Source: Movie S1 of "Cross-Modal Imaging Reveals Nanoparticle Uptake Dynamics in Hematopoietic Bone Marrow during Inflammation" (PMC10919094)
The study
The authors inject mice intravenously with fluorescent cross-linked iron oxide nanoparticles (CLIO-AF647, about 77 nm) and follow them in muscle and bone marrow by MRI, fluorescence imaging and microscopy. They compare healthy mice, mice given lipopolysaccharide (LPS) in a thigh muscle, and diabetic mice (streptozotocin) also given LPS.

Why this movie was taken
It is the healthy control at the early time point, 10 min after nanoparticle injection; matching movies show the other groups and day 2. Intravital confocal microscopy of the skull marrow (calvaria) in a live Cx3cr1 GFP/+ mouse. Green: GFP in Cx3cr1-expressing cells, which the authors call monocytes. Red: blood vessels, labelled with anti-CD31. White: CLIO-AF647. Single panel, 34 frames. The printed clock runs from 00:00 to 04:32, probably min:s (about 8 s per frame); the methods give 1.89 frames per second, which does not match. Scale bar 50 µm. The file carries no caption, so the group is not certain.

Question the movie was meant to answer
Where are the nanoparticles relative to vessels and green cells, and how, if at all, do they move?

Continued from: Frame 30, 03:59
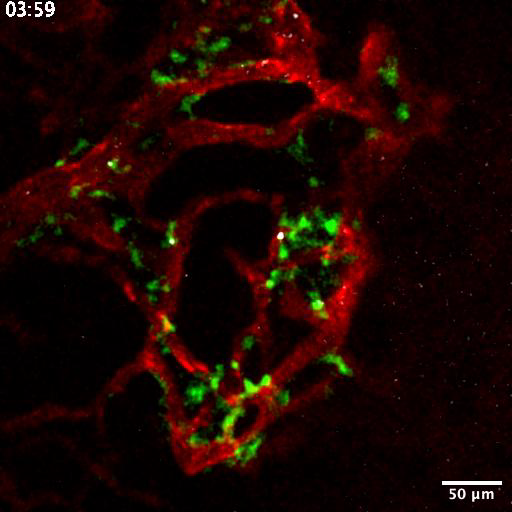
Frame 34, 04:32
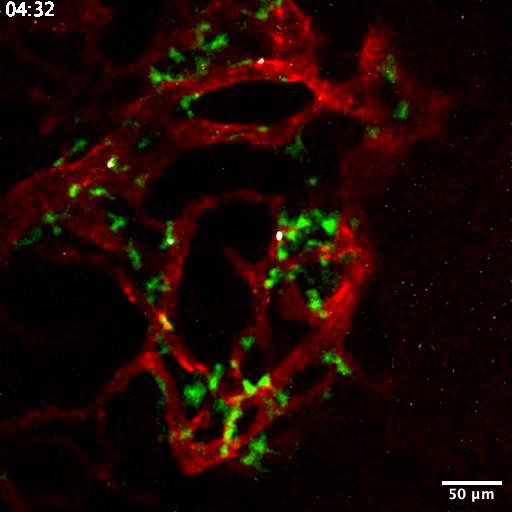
The marrow ends the movie with CLIO still held at its few long-lived sites, while a new GFP cell comes into the left vessel. A small GFP-positive cell, absent at 04:07, appears there at 04:15 about 30 µm from the CLIO-bearing cell and shifts about 9 µm by 04:32 while its neighbours move no more than about 2 µm. It shows no CLIO. A monocyte moving along the vessel would fit, though three frames and one plane cannot show whether it rolls, crawls or passes through focus.

The large deposit stays at the vessel edge. The left-vessel GFP cell's spot weakens at 04:07, then is bright by 04:24, and the central-loop cell's fades and returns. The right-arm GFP cell carries one of its brightest spots at 04:24 but little at 04:32; so many returns to one cell favour binding or uptake. The upper trunk clears, and the bright spot left in the upper branch is at its recurring point.

GFP cells outside the lowest tip become ragged while the vessel holds, as at 01:39, so motion during the GFP scan is likelier than crawling.

Overall, circulating and cell- or wall-associated CLIO probably coexist. No CLIO spread into the unlabelled spaces is evident, but dilute signal could be missed, and one plane cannot separate surface binding from internalisation.

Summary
Marrow sinusoids carry blood past endothelium and phagocytes, both known to clear particles. Here CLIO appears in two states. A few sites hold it: a large deposit stays at a vessel edge beside a dense Cx3cr1-GFP cluster in every frame. A left-vessel GFP cell meets a CLIO spot about 14 µm from its centre at 00:08; the spot draws in to about 7.5 µm by 00:49 and stays there, as capture would produce. A central-loop GFP cell and, less constantly, one inside the right arm also carry CLIO, and one point on the upper branch without GFP does so from 01:22 in most frames. Other CLIO changes position between frames, with rows or streaks along the left vessel at 01:22, 01:47 and 03:51, as expected for blood-borne material.

Most GFP cells keep their places. Sudden 5–15 µm jumps affect GFP cells (00:41, 00:57, 01:39, 02:03, 02:12, 03:09, 03:34) or CD31 vessels (02:28, 02:53, 03:18, 03:51), one without the other, and reverse in the next frame. Body motion during separate scans explains them better than crawling or remodelling. A CLIO-loaded cell on the right at 02:03, 03:09 and 03:34 probably moved into focus rather than suddenly taking up particles. No held site shows convincing growth.

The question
Partly answered. Detected CLIO lies mainly within or along CD31-labelled vessels and on about four GFP cells; most GFP cells show none. Held CLIO is clear at 00:00, 01:22, 02:28 and 04:32, where the large deposit keeps its place relative to neighbouring cells. Its displacement of about 4 µm by the end is shared by nearby GFP cells, so it reflects tissue drift. Movement onto a cell is best seen from 00:08 to 00:49 at the left-vessel cell. Changing CLIO is best seen at 01:22–01:30, when a spot in the lowest vessel disappears, and at 01:47 and 03:51. Flow direction, speed and entry into tissue cannot be read, because 8 s steps prevent tracking. One plane cannot separate surface binding from internalisation, and the movie alone says nothing about inflammation.

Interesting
1. Few GFP cells carry CLIO, even within the dense cluster, yet one appears to draw a spot in by 6–7 µm in 40 s. Uptake may depend on subtype or access to blood. The approach and the contrast are clear, their cause uncertain; weak signal could be missed. Faster imaging of such contacts, z-stacks, and flow cytometry with monocyte and macrophage markers would test it.

2. The largest deposit overlaps little GFP, and neither does the recurring point on the upper branch. They may belong to endothelium or GFP-negative macrophages, or be lodged aggregates; the upper-branch point could also be where passing material enters the plane. Persistence of the deposit is certain, its host unknown. Stabilin-2 or F4/80 staining with electron microscopy could identify it; clodronate depletion would test the need for phagocytes.

3. GFP cells show almost no net crawling: after drift is removed, most end within about 1 µm of where they began and none of those followed moves more than 2.5 µm. Patrolling monocytes in other small vessels cover about 9–17 µm per minute (PMC5742122). Many may be resident macrophages or adherent monocytes. The exception, a GFP cell that appears in the left vessel at 04:15 and shifts about 9 µm by 04:32, may be a travelling monocyte. I am confident about the stillness, less so about identity. Longer motion-corrected 3D imaging with Ly6C and macrophage markers, and a dye filling the vessel lumen, would test this.

